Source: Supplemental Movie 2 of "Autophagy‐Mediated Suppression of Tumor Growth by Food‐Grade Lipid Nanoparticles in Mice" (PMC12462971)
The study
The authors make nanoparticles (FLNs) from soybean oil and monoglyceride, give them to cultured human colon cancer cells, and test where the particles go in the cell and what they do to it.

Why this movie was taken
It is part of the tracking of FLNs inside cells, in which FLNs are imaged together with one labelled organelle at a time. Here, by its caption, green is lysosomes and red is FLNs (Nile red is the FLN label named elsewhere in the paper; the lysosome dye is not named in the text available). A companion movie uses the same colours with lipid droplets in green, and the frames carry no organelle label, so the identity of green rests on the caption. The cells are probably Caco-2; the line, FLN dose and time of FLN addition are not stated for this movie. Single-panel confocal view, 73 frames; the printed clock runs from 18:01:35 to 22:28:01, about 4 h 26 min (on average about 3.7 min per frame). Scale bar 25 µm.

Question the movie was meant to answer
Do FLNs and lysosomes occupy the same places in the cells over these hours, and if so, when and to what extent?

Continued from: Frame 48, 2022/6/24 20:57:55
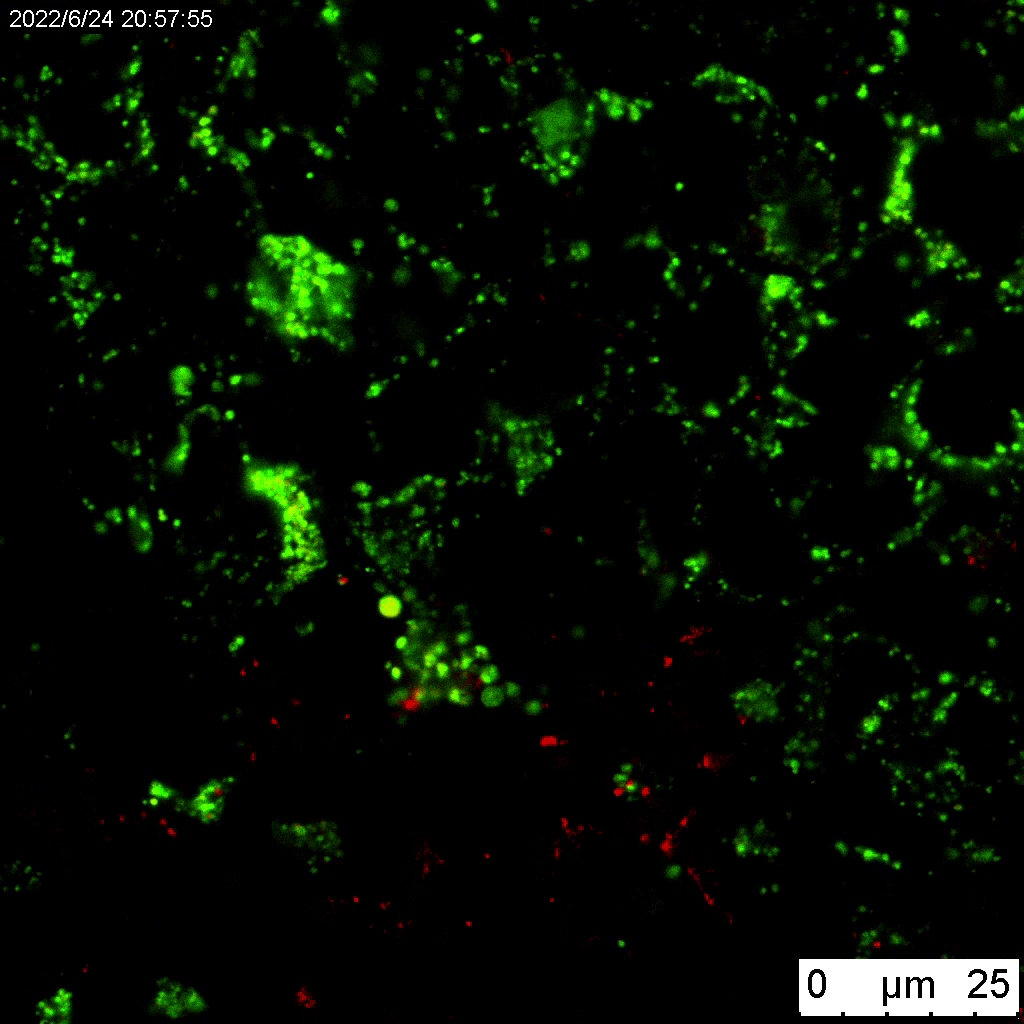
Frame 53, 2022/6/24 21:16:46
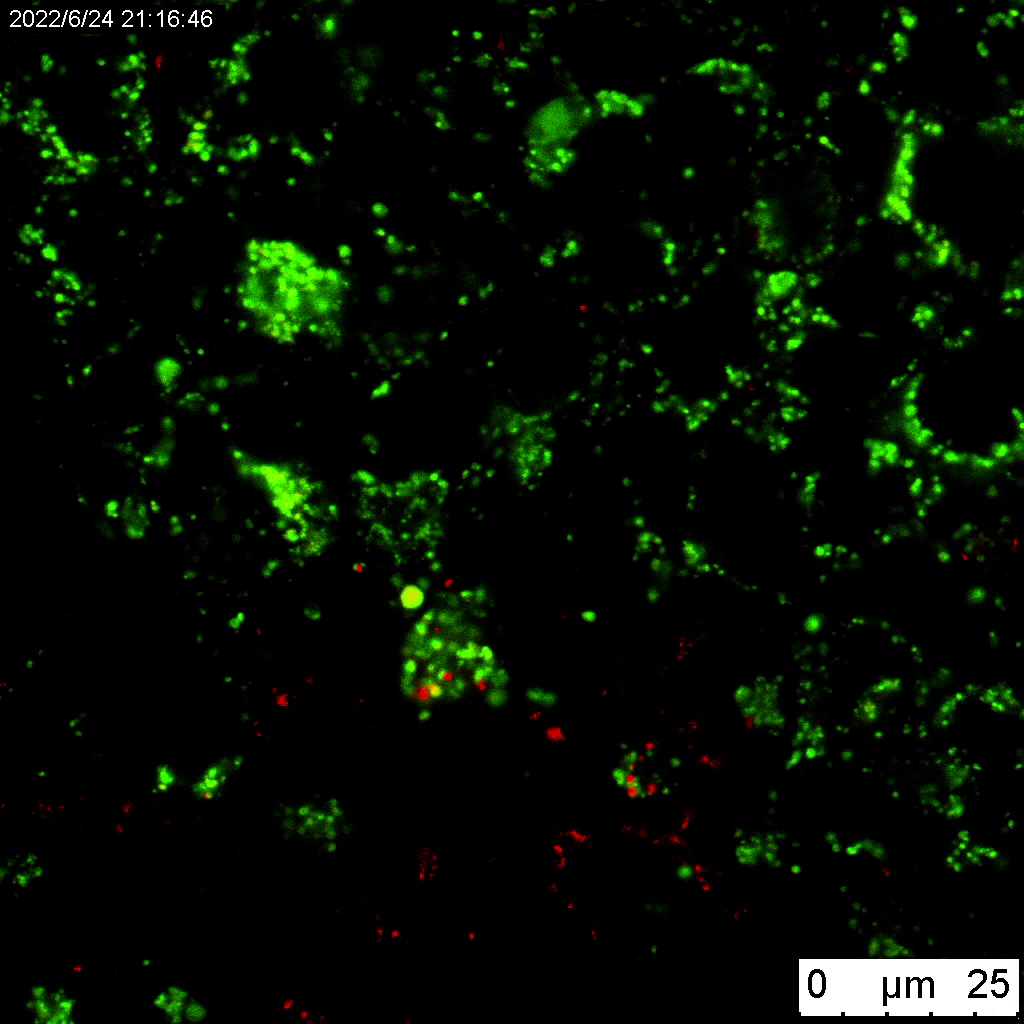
FLN signal in marked compartments reaches a high point at 21:01, about 62% of the clear FLN signal, then eases to about half by 21:16. Lipid breakdown, dye loss or a focal shift could lower it. In the remodelling cell, the compartments draw into a compact group, and by 21:16 several FLN specks lie between them, not only along the gap-facing edge. One body at that edge is strongly mixed at 21:01 and stays so, beside a purely FLN patch. Delivery from endosomes into lysosomes would look like this, as would particles in another plane. The dominant body remains mixed and shifts with the group, so the lower FLN share at 20:57 was not the start of clearance.

In the gap, a disc of FLN specks about 6 µm across appears at 21:05 and is gone by 21:09, as the top or underside of a particle-covered cell crossing the focal plane would look. A small marked group there keeps FLN specks interleaved with its puncta, which suggests uptake or surface binding.

The dense cluster narrows at its far end and loosens at the other, still weakly FLN-positive over about half its marked area. The curved strand breaks into separate pieces by 21:05, so it was either a short-lived tubule or aligned compartments. The brightest FLN patches remain outside.

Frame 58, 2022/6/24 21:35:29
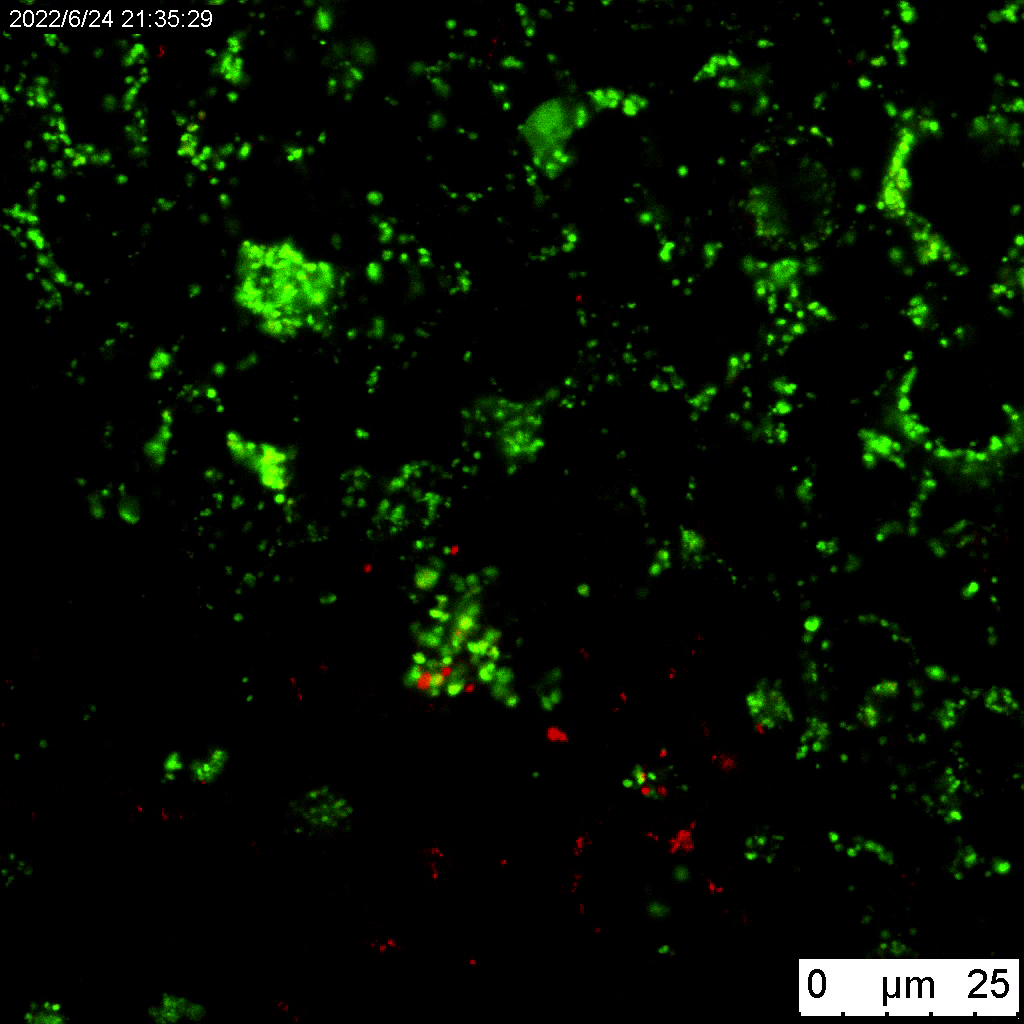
The remodelling cell's main mixed compartment is fading while smaller ones in the same cell become mixed. The dominant body, bright in both channels at 21:16, dims steadily from about 21:20 and by 21:35 is a soft, weak, mostly marker-positive disc of similar size. Emptying, loss of acidity or lipid breakdown could do this, but its blurred edge makes drift out of focus at least as likely. One or two bodies deeper in the group turn mixed from about 21:28; content may be shared between compartments, though no transfer is visible. The FLN patch at the gap-facing edge persists, touching marked bodies but mostly distinct from them.

The dense cluster loses its loose end by 21:28, leaving a compact wedge and scattered puncta. What remains keeps its weak FLN-channel signal, as do the rounded cluster beyond it and the cell far from the gap, so the earlier gain is retained but does not build further. In the gap, the small marked group keeps fewer FLN specks, so its gain at 21:16 was not progressive loading, while margin-held FLNs regroup into a coarse patch by 21:31. Close to half of the clear FLN signal lies in marked compartments, with the brightest patches outside.

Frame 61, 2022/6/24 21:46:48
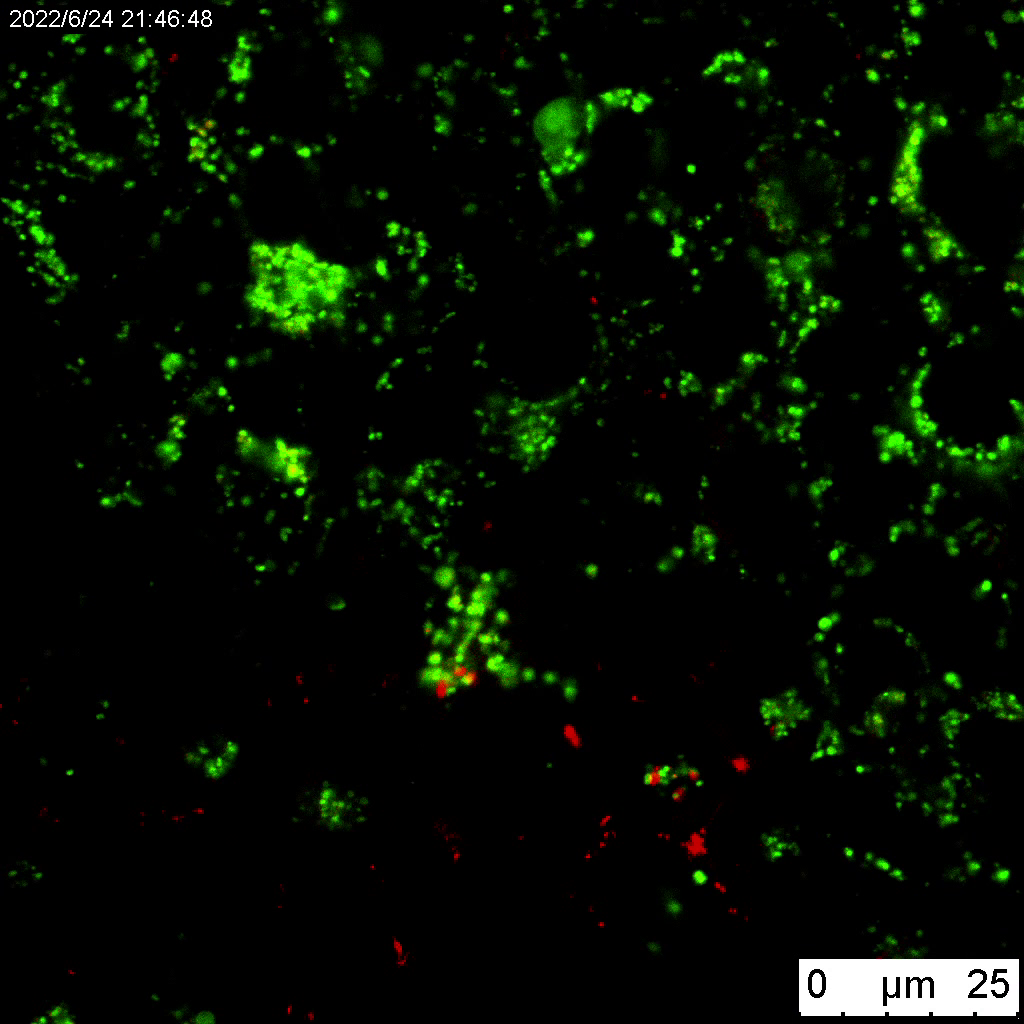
The remodelling cell still has its dominant mixed compartment. The soft disc of 21:35 is a sharp, bright body of about 2.5 µm by 21:39, then softens again by 21:46, so movement through the focal plane fits better than emptying or loss of acidity. At the gap-facing edge FLN specks persist and a few overlap marked bodies, consistent with limited delivery or particles stacked in depth. By 21:46 a tapering marked strand about 7 µm long also appears within the group, where separate bodies lay before. Lysosomal tubulation would look like this, as would aligned compartments along a microtubule. A loose row of bodies reaching from the group toward the gap also straightens, probably along a thin process.

In the gap, the small marked group regains FLN signal from 21:39, with mixed points by 21:43 and 21:46, so its link with FLNs fluctuates but recurs. The weak FLN-channel signal rises slightly in the dense cluster, the rounded cluster beyond it and a beaded group far from the gap. Because several cells rise together in a few minutes, a change of focus may contribute alongside FLN or Nile red arriving. About half of the clear FLN signal lies in marked compartments, and the brightest patches remain outside.

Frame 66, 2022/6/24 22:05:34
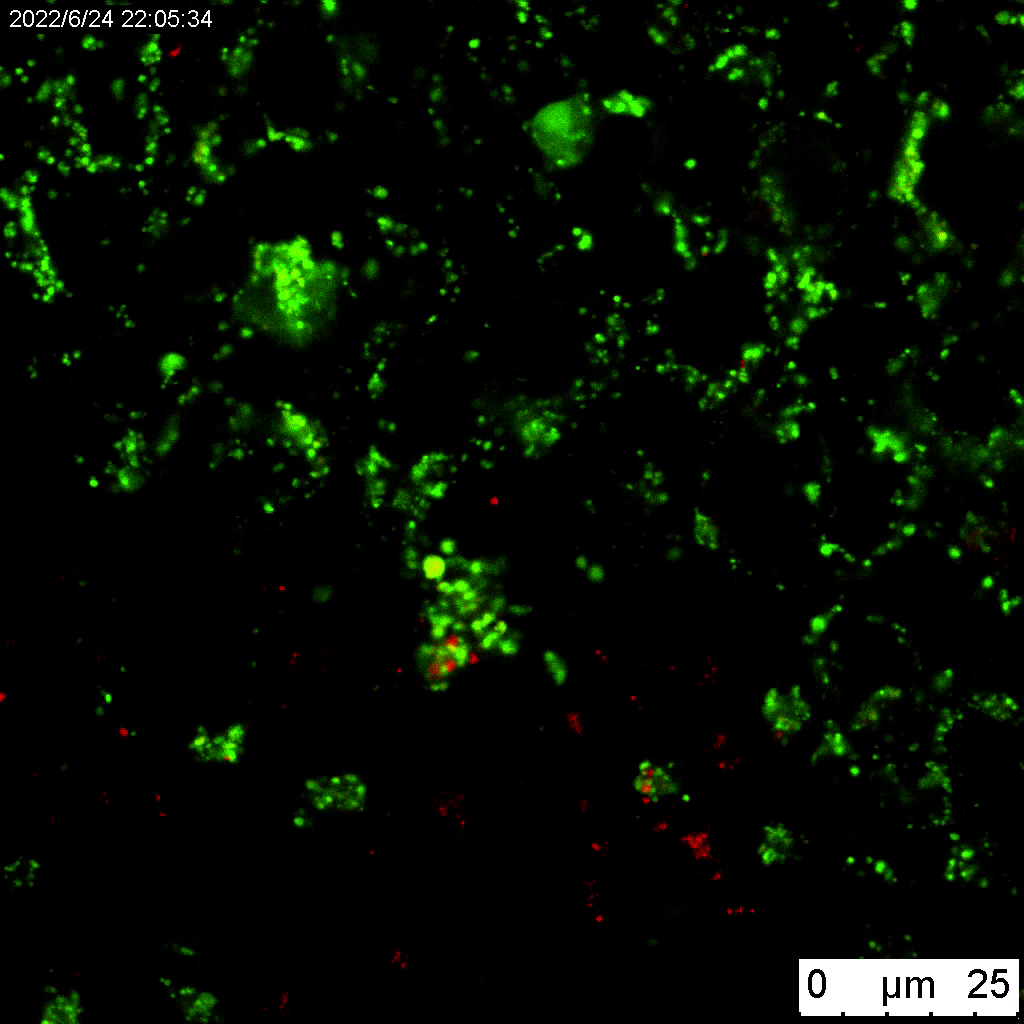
In two cells, FLN specks intermix more closely with marked compartments. The small group in the gap draws from a loose row into a rounded cluster, with FLN signal over more than half its marked area from 21:54 to 22:01 and separate specks inside it at 22:05. Specks also lie among bodies at the remodelling cell's gap-facing edge. Endosomes meeting lysosomes would look like this, as would particles stacked in depth. Beside that cell, a speck and a marked punctum stay paired from 21:54 to 22:01, suggesting contact or one shared vesicle.

The rounded cluster farther from the gap gains a diffuse marker haze from 21:54, leaving puncta in a central column by 22:05. Dye leaking from permeabilised lysosomes in a stressed cell is possible, but so is out-of-focus signal. Its compartments carry weak FLN-channel signal without clear specks, no more than other cells that stay sharp, so FLN loading is not its evident cause but is not excluded either.

The dominant mixed body dims, then sharpens abruptly at 22:05 as many structures elsewhere change, again favouring a focal shift. A little over half of the clear FLN signal lies in marked compartments, while the brightest patches remain outside.

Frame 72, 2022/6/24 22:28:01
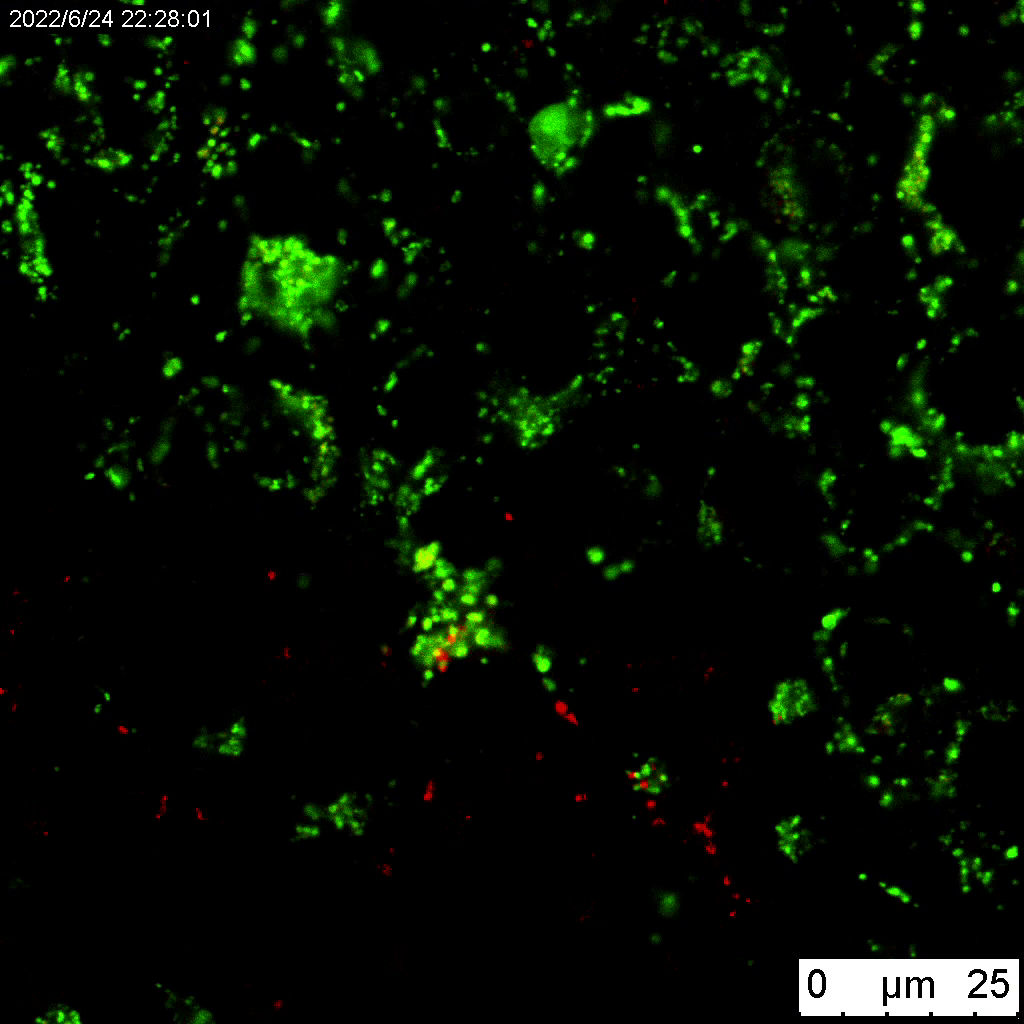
FLN signal ends the movie shared about equally between marked compartments and places outside them, unevenly among cells. At the remodelling cell's gap-facing edge, specks stay interleaved with marked bodies and several points are strongly mixed from 22:20, consistent with limited delivery or stacking in depth. Its dominant mixed body, round until 22:20, becomes irregular by 22:28; contact with a neighbour, splitting or a focal shift could explain this. The small gap group loosens and its specks move toward its border, so it again shows no steady loading.

Deeper in the sheet, the marked group left where the dense cluster lay lengthens into an arc of about 14 µm, probably following its cell's shape or nucleus, with faint mixed points. The cell far from the gap and a beaded group deep in the sheet also stay weakly FLN-positive, while a diffusely stained cell gains almost none. Traces of FLN or free Nile red would fit this unevenness better than spill-over.

The hazy cluster keeps its haze while puncta spread beyond their column, so wholesale lysosome rupture seems unlikely. The brightest FLN patches remain outside, which may mean slow uptake or a non-lysosomal route.

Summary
Lysosomes normally receive endocytosed cargo, including lipid that their acid lipase can digest, so this movie follows whether FLNs reach them. At 18:01 the presumed lysosomes fill much of the cell sheet with no detectable FLN signal. By 18:35, before FLNs visibly accumulate, one cell beside the gap has spread its compartments apart, one growing modestly to almost 3 µm. FLNs gather at the gap edge from 18:46 to 19:09, almost entirely outside marked compartments, and partly outline a probable cell border by 19:39, as surface-bound clusters or peripheral endosomes would.

From about 19:20 the remodelling cell's largest compartment gains FLN-channel signal, and from 19:31 to 19:46 the dense cluster and then other cells, including one far from the gap, gain it more weakly. The overlap grows until 21:01 and then holds with fluctuations to the end. FLN specks also interleave with marked compartments in the remodelling cell (21:16 onward) and in a small group in the gap (clearest 21:54 to 22:05). The brightest FLN patches still lie outside at 22:28. Delivery to lysosomes, uneven between cells, fits; so does Nile red leaving its particles. Fusion and digestion were not seen.

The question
The movie answers mostly yes, in part and late: FLN signal and marked compartments come to share places. Of the clear FLN signal, almost none lies in marked compartments at 19:09, about 14% at 19:39, 30% at 20:01, 43% at 20:42 and 62% at 21:01, then mostly 50 to 58% to 22:28; chance placement gives about 5 to 15%. Of the brightest FLN signal only about a third is inside at the end. The remodelling cell and dense cluster gain most, and some cells almost none. Spill-over is unlikely, because equally bright compartments showed no such signal before FLNs arrived, and in the companion movie, with another marker, bright cells stayed almost free of it for over three hours. Particles cannot be told from their dye: Nile red can pass from other nanoparticles into cells by contact [PMC4355425]. Caco-2 cells do endocytose Nile red-labelled oil nanoemulsions [PMC5707566]. A single plane cannot separate inside from adjacent, display saturation limits the measurement, lysosome identity rests on the caption, and the time of FLN addition is unknown.

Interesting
1. One cell spreads its marked compartments, and one grows modestly, before FLNs visibly accumulate; later its large compartments gain the most FLN signal. Swollen lysosomes might retain lipid, or these could be lipid droplets. The order is fairly certain, the size change small and the cause unknown. Test with LAMP1 plus a droplet marker, in z-stacks with and without FLNs.

2. Bright FLN patches stay around the gap, yet weak FLN-channel signal appears in compartments far from it. Edge cells may expose more membrane to particles, while free dye or small particles travel farther. I am fairly sure of the pattern. Test with a dye fixed covalently to FLN lipid beside Nile red, and with membrane and junction labels.

3. Marked compartments gain FLN signal unequally, and neither distance from the gap nor marker brightness explains it: the dense cluster and a distant cell gain clearly, a diffusely stained cell hardly at all. Uptake, lysosomal lipid or pH may differ between cells. Confidence is moderate, from few cells. Test by measuring FLN uptake, lysosomal pH and protease activity per cell, with photoconversion of the lysosome dye checked without FLNs.

